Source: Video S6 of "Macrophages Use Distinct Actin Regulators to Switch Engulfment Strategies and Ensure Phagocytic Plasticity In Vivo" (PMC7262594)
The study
The authors film macrophages in living Drosophila embryos and ask how these cells use their actin cytoskeleton, and which actin regulators they use, to take up dead cells and other debris.

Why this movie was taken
Most of the study concerns apoptotic corpses; this movie looks at macrophages at a wound, where the debris is necrotic. The ventral epithelium of a stage 15 embryo was wounded by laser ablation. Macrophages express LifeAct-GFP (green, labels F-actin); they appear to be otherwise wild type, though the legend gives no mutant. The epithelium and the debris carry no colour of their own here. Single panel: the asterisk marks the wound and the dashed line the wound edge, both drawn by the authors, who also add an arrow to point out an event of interest. Spinning disc confocal, shown as a maximum-intensity projection (stacks of about 20 slices, 0.5 µm apart), one frame every 30 s; the printed clock runs from 00:00 to 14:30 (min:s). The time between wounding and the first frame is not stated. Scale bar 10 µm.

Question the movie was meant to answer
What do macrophages at and around the wound edge do over time, what shapes do their actin-rich protrusions take, and how, if at all, do they take up debris?

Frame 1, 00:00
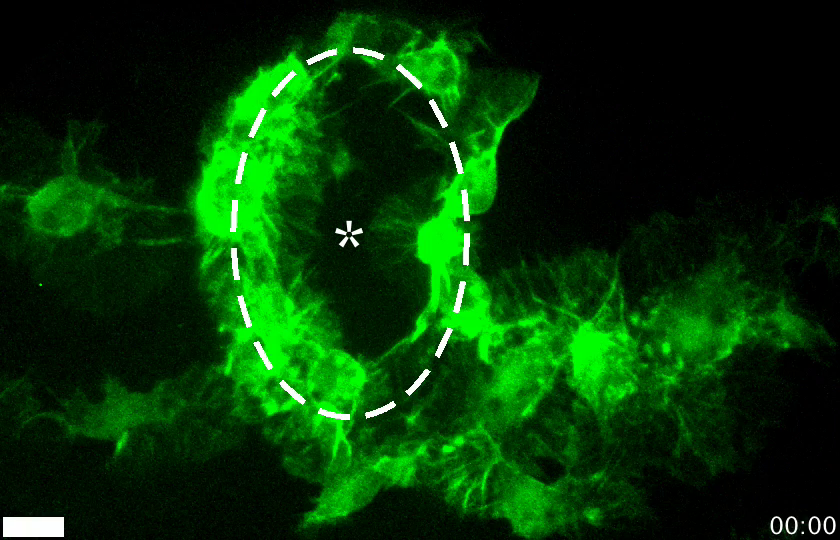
Macrophages (hemocytes) have already gathered at this laser wound, so the movie opens with recruitment well advanced. At this stage they patrol the space beneath the ventral epithelium. Earlier work shows that wound cues, including calcium-triggered hydrogen peroxide, draw them to damage (PMC3629559), where they clear necrotic cells. Arp2/3, activated by SCAR/WAVE, builds the branched actin of their broad lamellipodia; Ena elongates straight filaments that Fascin bundles within these sheets, while the formin Dia makes rarer, probing filopodia (PMC6432709). The experiment asks which of these structures handles necrotic debris, and whether uptake needs a classical phagocytic cup.

LifeAct reports F-actin in macrophages only, so the dark wound centre is not necessarily empty: it probably holds unlabelled debris. Macrophages crowd the margin, packed so tightly along one side that their boundaries merge, although overlap in the projection adds to that brightness. Several send fine, actin-rich spikes inward, and a compact cell on the opposite margin spreads a faint, ribbed fan toward the centre. Outside, less crowded macrophages spread thin lamellae stiffened by radial actin bundles, and one more distant cell extends long processes toward the wound. Dark, rounded spaces among the outer cells could be phagosomes or merely gaps between lamellae; a single frame cannot show uptake.

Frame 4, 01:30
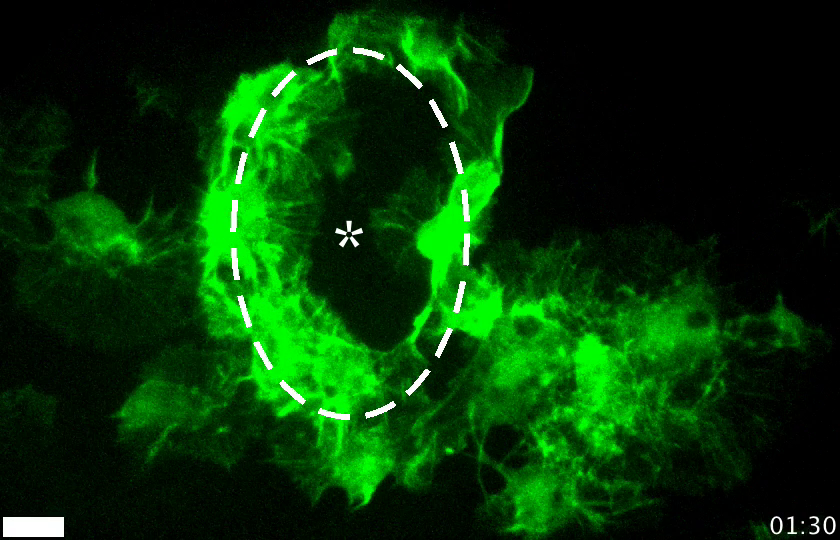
The macrophages hold the wound margin and keep rebuilding their actin, with no clear uptake yet. On the crowded side, fine spikes and ribbed lamellae keep probing the centre but change shape within each 30 s step. The rounded cell at the lower margin flattens into a broad, ruffled sheet, so it probably spreads by Arp2/3-driven branching. The fan from the compact cell opposite persists, suggesting sustained contact or probing, though unlabelled debris cannot be seen.

Recruitment also continues: an outlying cell on the crowded side shifts several micrometres toward the wound, extending a thin rear process that is gone by 01:30. Its neighbour replaces long processes with a broader, ruffled lamella.

Among the cells outside the opposite margin, sheets thin and part into dark openings crossed by fine strands, probably retraction fibres or cell contacts. These larger openings look like gaps between cells rather than phagosomes. One smaller dark round space beneath an actin-rich band is a possible vacuole, but its formation is not resolved.

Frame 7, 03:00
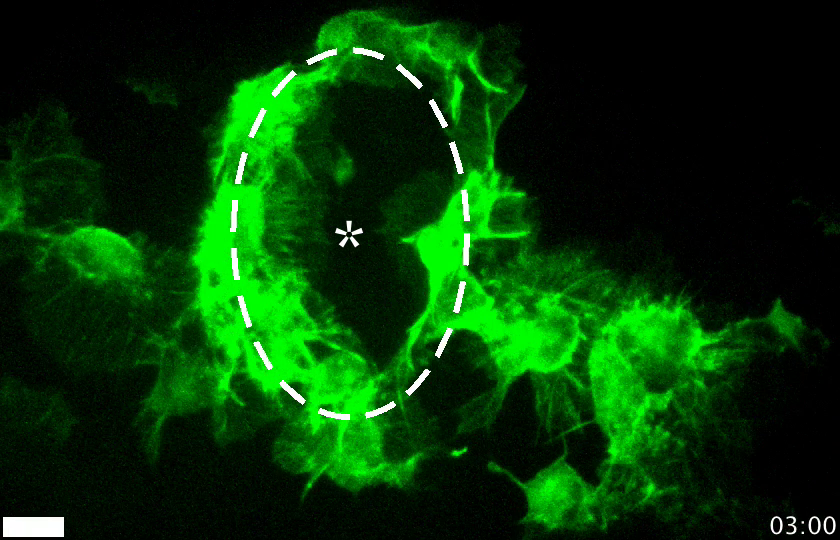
Outside the wound, macrophages that had been spread over one another pull in their sheets and separate, while those at the margin hold position. Two outer cells gather F-actin into bright, curved rims as their lamellae part, the farther one from 02:00 and the nearer one mainly by 03:00. The dark openings widen and join, supporting the earlier reading of gaps rather than phagosomes. Myosin-driven contraction probably helps. Contact inhibition, known to separate fly macrophages (PMC4398973), is another possible contributor.

A thin tether between a small outer macrophage and the lower margin cell breaks between 02:30 and 03:00. The small cell's end shortens to a knob-ended stub, while F-actin-rich beads stay on the tip of the margin cell's process, so at least this strand behaves like a retracting fibre.

The compact margin cell keeps its faint inward fan, now with one stout spike. Beside it, the next macrophage along the margin begins to protrude away from the wound: a small lamella at 02:00–02:30 becomes, by 03:00, two straight, probably bundled spikes about 7 µm apart with a faint sheet between them. The two bodies overlap, so the owner of the lower spike is not yet certain. The earlier possible vacuole becomes indistinct, and no cup closure or debris uptake is resolved.

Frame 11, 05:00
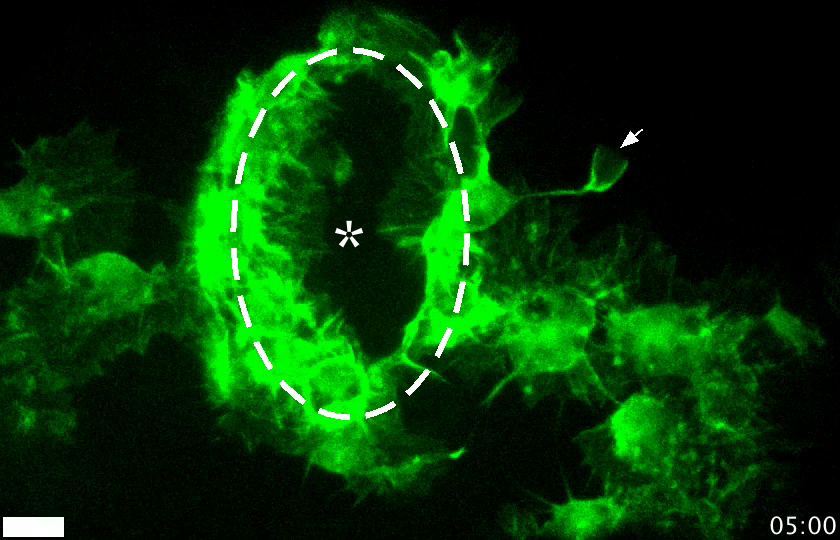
A macrophage on the wound margin reaches away from the wound with a stalked, cup-like protrusion, probably toward unlabelled debris. The two spikes seen at 03:00 lengthen as the sides of one faint lamella, and by 04:00 their bases have merged into a stalk carrying an open fork. The tip advances about 16 µm in two minutes, fastest before 04:00; the stalk then thins and lengthens to about 15 µm as the fork becomes a dark-centred pocket with a faint outer edge. The cell body is now distinct from the compact cell beside it, so both spikes belong to this one macrophage.

This is not a cup built flush on the cell body. It resembles filopodial phagocytosis, in which fly macrophages reach out with filopods that depend on Ena and Dia and draw material back to the body (PMC10952863). Here bundled filaments probably make the stalk and sides, while branched actin may still drive the sheet between them. Neither a particle nor closure is resolved, so capture remains a guess.

Farther out, an elongated macrophage detaches from its neighbour and rounds up, continuing the separation. The outer macrophage nearest the wound again shows a round, F-actin-edged space from 04:00 to 05:00, in about the same part of the cell as at 01:30–02:30: a candidate vacuole whose origin was not captured.

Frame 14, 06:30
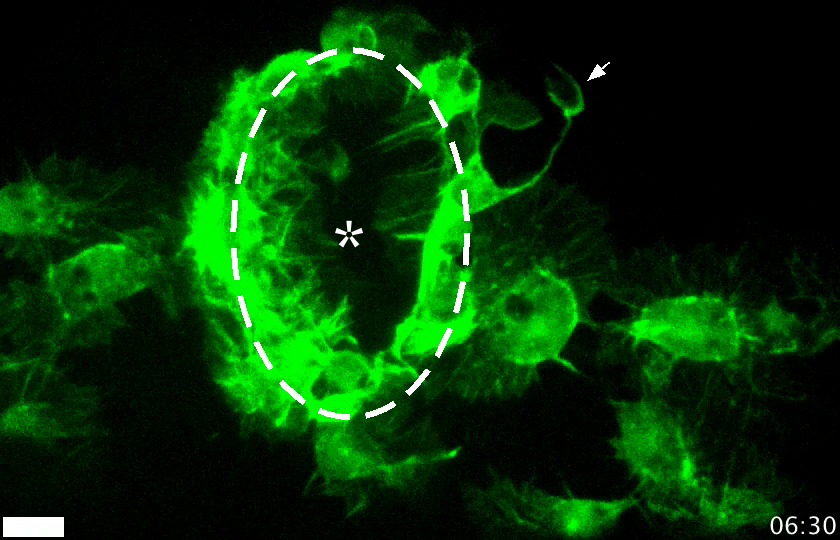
The margin macrophage keeps its stalked cup and sweeps it sideways, away from the outer macrophages, so the structure behaves like a flexible, mobile arm. The base of the cup moves about 13 µm, mostly before 06:00, while the stalk bends and grows from about 15 to 20 µm, so extension has not finished. Actin growth plus tension along the stalk could redirect it; an attached, moving particle is another explanation. The cup narrows to a dark-centred loop with F-actin-rich sides, as if fitting around something unlabelled, but closure and capture remain unresolved.

On the same margin, macrophages send several straight spikes into the wound from 06:00, probably bundled filaments, so probing continues in both directions.

Outside, the nearest macrophage builds a smooth F-actin arc facing its neighbour while ribbed lamellae spread on other sides. The neighbour compacts by 06:30, leaving thin strands between them, consistent with contractile separation. The nearest cell's 4–5 µm dark space persists throughout, favouring a vacuole over a passing gap, perhaps holding an earlier meal.

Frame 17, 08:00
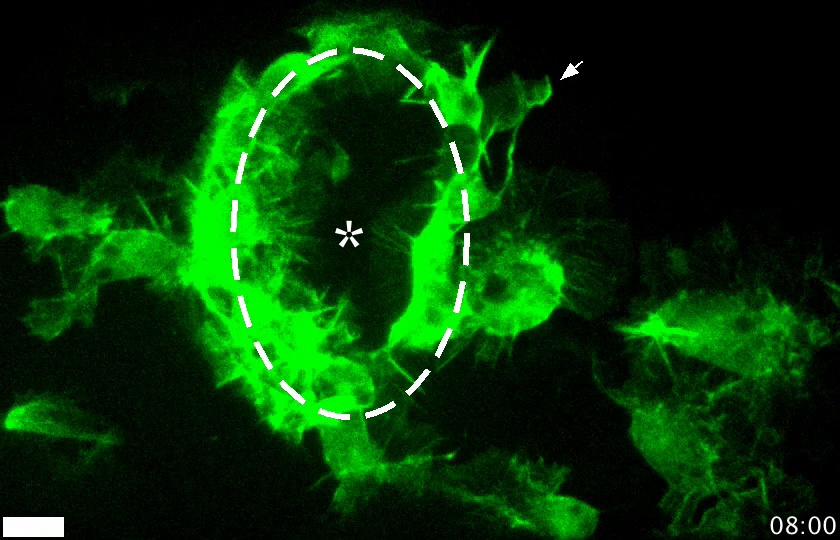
The margin macrophage now begins to haul its stalked cup back. The stalk shortens from roughly 20 to 15 µm, steadily over the interval, and pulls straight by 07:00, which suggests tension, probably from actin disassembly and myosin pulling. The cup opens rather than seals: the narrow loop becomes an angular, open-sided pocket by 07:00–07:30, then shrinks against a second lamella that lies between this cell and its neighbour on the margin and may belong to either. This weakens my earlier suggestion that the cup was fitting around something. It could be dragging unlabelled debris home or withdrawing empty, and no closure or uptake is resolved.

The neighbour raises stout, forked spikes away from the wound, while a long spike into it, still present at 07:30, is gone by 08:00, so probing stays transient.

The nearest outer macrophage loses much of its lower lamella and shifts toward the margin, yet its thin, ribbed lamella facing away from the wound persists and starts to widen. F-actin brightens along the body at the base of this sheet, where retrograde flow probably gathers filaments; its dark space persists, still favouring a vacuole. The next cell outward gathers bundled F-actin into a star facing the widening gap. Beyond the crowded margin, an outer macrophage narrows and reaches the rim, so recruitment continues.

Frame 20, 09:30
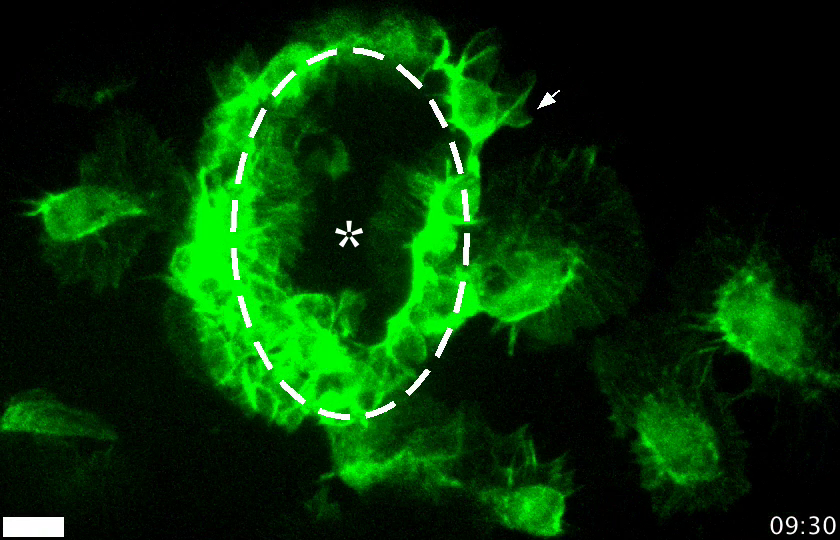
The margin macrophage draws its stalked cup closer but still holds it off the cell. The tip holds still until 08:30, then retreats about 6–7 µm by 09:30, leaving the base of the cup about 10 µm from the cell body. The stalk straightens alongside a second process, and by 09:00 the two look like one thick strand, so part of the shortening may be zippering or overlap rather than retraction. The cup becomes a small, still-open fork, partly masked by the neighbouring macrophage; carried debris remains possible, but no closure is resolved.

The nearest outer macrophage extends its thin, radially ribbed lamella several micrometres farther away from the wound, probably by Arp2/3-driven branching, while the F-actin along its body dims. Its dark space persists, less distinctly.

Farther out, the star collapses as its cell retracts and compacts, leaving fine strands toward its neighbour, again consistent with contractile separation. On the crowded side, one outer macrophage merges into the margin by 09:30, continuing recruitment. Within the wound, an F-actin-positive patch that has sat in one place since the opening frame is now partly ringed by a thin arc around a dark centre. Its fixed position suggests a process or fragment held against debris rather than an advancing cup, but that is a guess.

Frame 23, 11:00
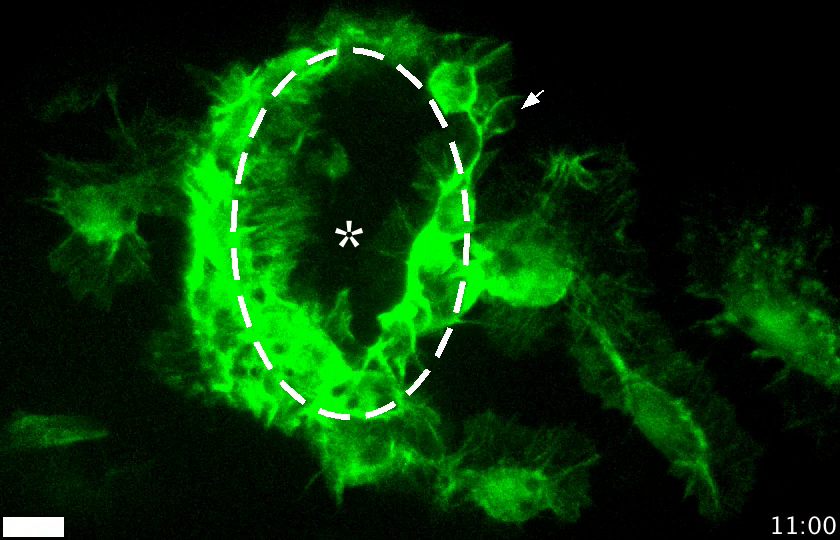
The margin macrophage still holds its cup out on a stalk, now about 7 µm long by 11:00. The neighbour pulls its processes in, rounds up and shifts about 3 µm toward the wound rim, uncovering the thin stalk by 10:30, though a short strand still joins the neighbour to the base of the cup. The cup changes from a narrow fork at 10:00 to a rounded, dark-centred pocket with thin F-actin rims. It could be enclosing unlabelled debris or simply reshaping, as no closure is resolved.

Inside the wound, ribbed lamellae on the crowded side stay extended, while the patch keeps its place and size as the arc beside it fades, without visible sealing.

Outside, the nearest macrophage's broad fan now overlaps the next cell's lamella. The fan keeps its full spread, but bundled F-actin gathers at its far edge into a small star by 10:30, so its network is being reorganised before any withdrawal. The other cell elongates, with an F-actin cable running toward the contact by 11:00. In other fly macrophages, an actin fibre linking two colliding cells builds tension across the contact before they separate (PMC4398973); that is probably starting here.

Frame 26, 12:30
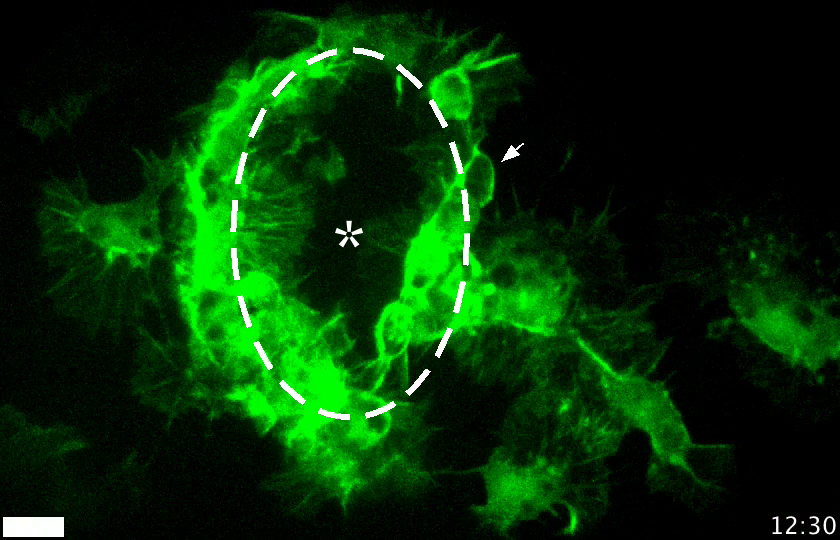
The margin macrophage folds its cup down against its own stalk, and the cup looks closed for the first time. At 11:30 the pocket still points outward. By 12:00 one F-actin strut stands out from the top of the stalk with a faint sheet hanging beside the stalk, and by 12:30 the edge of that sheet has become a nearly continuous F-actin rim, roughly 8 by 5 µm, that meets the cell body, with the old stalk as its inner side. The top of the stalk hardly moves until 12:00 and then comes in only about 3 µm, so this closure is mainly a folding of the sheet, probably by new actin assembly along its edge, with myosin tension helping. This favours enclosure of unlabelled debris, although an empty fold in projection would look similar, and internalisation is not shown.

Other margin cells form rims around dark centres: a ring by 12:30 and a dome from 11:30. These are further possible uptake sites.

Outside, the nearest macrophage now loses most of the far part of its fan, mainly between 11:30 and 12:30, and the star there breaks up. The elongated macrophage shortens while its F-actin cable persists, and by 12:30 a fibre in its neighbour lies roughly in line with it, supporting tension across their contact. The lower outer macrophage, tethered to the margin group by a thin strand, spreads a broad lamella into the gap.

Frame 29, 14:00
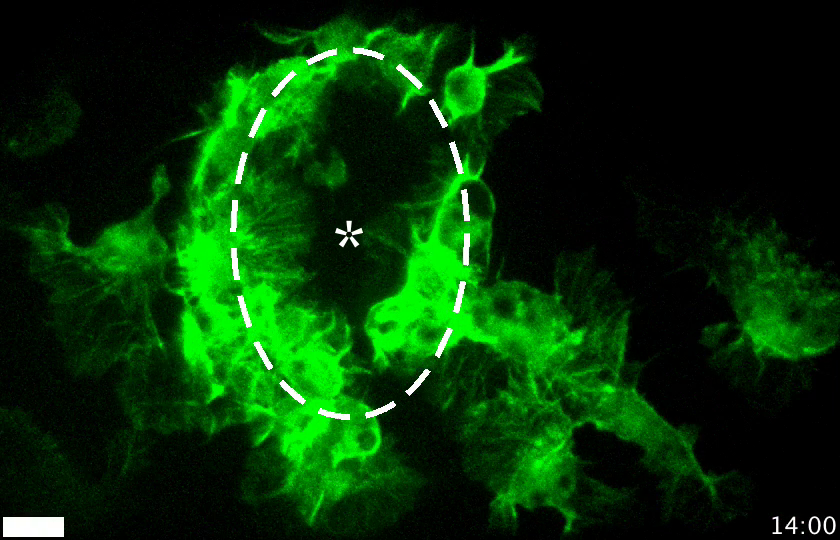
The margin macrophage seats its stalked cup directly on its body, the last step of the retrieval. The closed F-actin rim persists, draws in by about 4 µm, mostly after 13:00, and becomes a broad dome whose base merges with the cell, with F-actin gathering there by 14:00. That strengthens the case for hauled debris, since an empty fold would probably flatten; the unlabelled contents and full internalisation remain unseen. At 13:00 the same cell raises a second, smaller strut with a faint sheet from the base of the rim, and by 14:00 this too lies folded against the body, so the folding movement is repeated.

Nearby, the ringed margin macrophage withdraws the thin processes that reached toward the crowded side and compacts around smaller dark spaces, probably vacuoles. The lower margin cell's dome now outlines a round, roughly 3 µm space with a strong F-actin rim, another possible phagosome.

Outside, fibres in the two touching macrophages form a nearly continuous line at 13:00, supporting tension across their contact. The line then breaks up while ribbed lamellae spread, so tension may relax, but these two cells have not visibly separated. The lower macrophage draws its body away from the elongated one, opening a gap between them, yet their lamellae still meet at one end of it.

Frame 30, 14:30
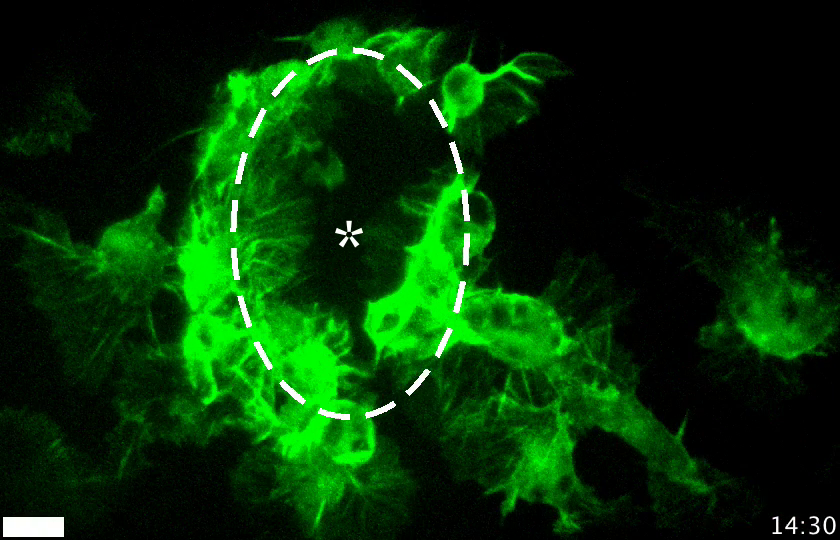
The margin macrophage appears to pull its retrieved cup further in and build up actin beside it. The wound-facing arm thickens into a broad F-actin flank continuous with the cell, while the thin outer rim rounds up and sinks by about 2 µm around a dark space of about 5 µm. This suits debris being drawn into the body, but the movie ends before internalisation or rim disassembly, and the contents were never labelled. Short spikes still probe the wound from this flank, so probing and retrieval can coexist.

The rounded neighbour farther along this margin opens the end of its outward F-actin bundle into a fork, with a faint sheet spread between two bright sides and reaching several micrometres beyond the old tip. This is much like the first cup at 04:00, so a second stalked cup may be starting, or the cell may simply be probing.

Outside, the nearest macrophage compacts behind a smooth F-actin cortex as its ribbed lamella fades. Several dark spaces are now distinct, probably vacuoles from earlier meals. Its fibres no longer align with the elongated cell's, consistent with released tension, though the two still touch.

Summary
Macrophages had already gathered at the wound at 00:00. They held its margin throughout, with limited further recruitment on the crowded side, while spikes and ribbed lamellae repeatedly probed inward. LifeAct shows F-actin only; by analogy with other work, Arp2/3 probably builds the sheets, and bundled filaments from Ena or Dia the spikes and stalks.

Between 03:00 and 05:00 one margin macrophage turned two outward spikes and the lamella between them into a cup on a long stalk, its tip advancing about 16 µm in two minutes. It swept the cup sideways while the stalk grew to about 20 µm by 06:30, then shortened the stalk to about 15 µm by 08:00 and 7 µm by 11:00, reshaping the still-open cup. Between 11:30 and 12:30 the cup folded down along its stalk and appeared to close against the body; it became a dome by 14:00 and sank further by 14:30.

Meanwhile, outer macrophages spread, touched and in several cases pulled apart. F-actin fibres were nearly aligned across one contact at 13:00; that pair was still touching at 14:30.

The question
The movie answers partly. It clearly shows margin macrophages staying at the wound and making inward spikes, ribbed lamellae and an outward stalked cup (00:00, 05:00, 08:00). The cup's extension, sweep and retrieval (03:00–14:30) show that a cup-like structure can form far from the cell body, from spikes and lamella, and be drawn back. This fits filopodial phagocytosis, known from apoptotic clearance in fly embryos, where macrophages reach out with filopods that depend on Ena and Dia and draw debris in without a large lamellipodial cup (PMC10952863). A companion movie of apoptotic clearance shows a similar loop on a stalk drawn in within about five minutes. The movie therefore suggests that necrotic debris at a wound can be handled the same way. Uptake itself is only inferred: the debris is unlabelled, apparent closure at 12:30 comes from a projection, and the movie ends before internalisation. It is one clear event, with a second fork just starting at 14:30, and no regulator is tested.

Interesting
1. The stalked cup formed outside the wound and swept about 13 µm sideways. The macrophage may follow debris scattered beyond the margin, or the arm may simply swing. The movement is clear, its target unknown. Labelling necrotic debris and filming volumes would test this.

2. The cup seemed to close by folding against its own stalk, not by sealing at its far tip. A strut with a hanging sheet at 12:00 became a rim meeting the body at 12:30, while the top of the stalk moved only about 3 µm; a smaller strut and sheet folded the same way by 14:00. Branched actin in the sheet and bundles in the stalk may cooperate here. I am fairly sure of the shape change, unsure that anything was enclosed. Faster volume imaging with labelled debris, comparing Arp2/3-deficient and ena dia mutant macrophages, would test it.

3. Outer macrophages retracted from neighbours, while margin cells stayed crowded. The pair that nearly aligned its fibres stayed in contact from at least 10:00 to 14:30, whereas dispersing fly macrophages usually begin to retract little more than two minutes after lamellae touch (PMC4398973). Wound or debris signals may override contact repulsion locally, but this is one pair and the explanation is a guess. Comparing contact duration and separation at the margin and farther away, with myosin and microtubule reporters, would test it.

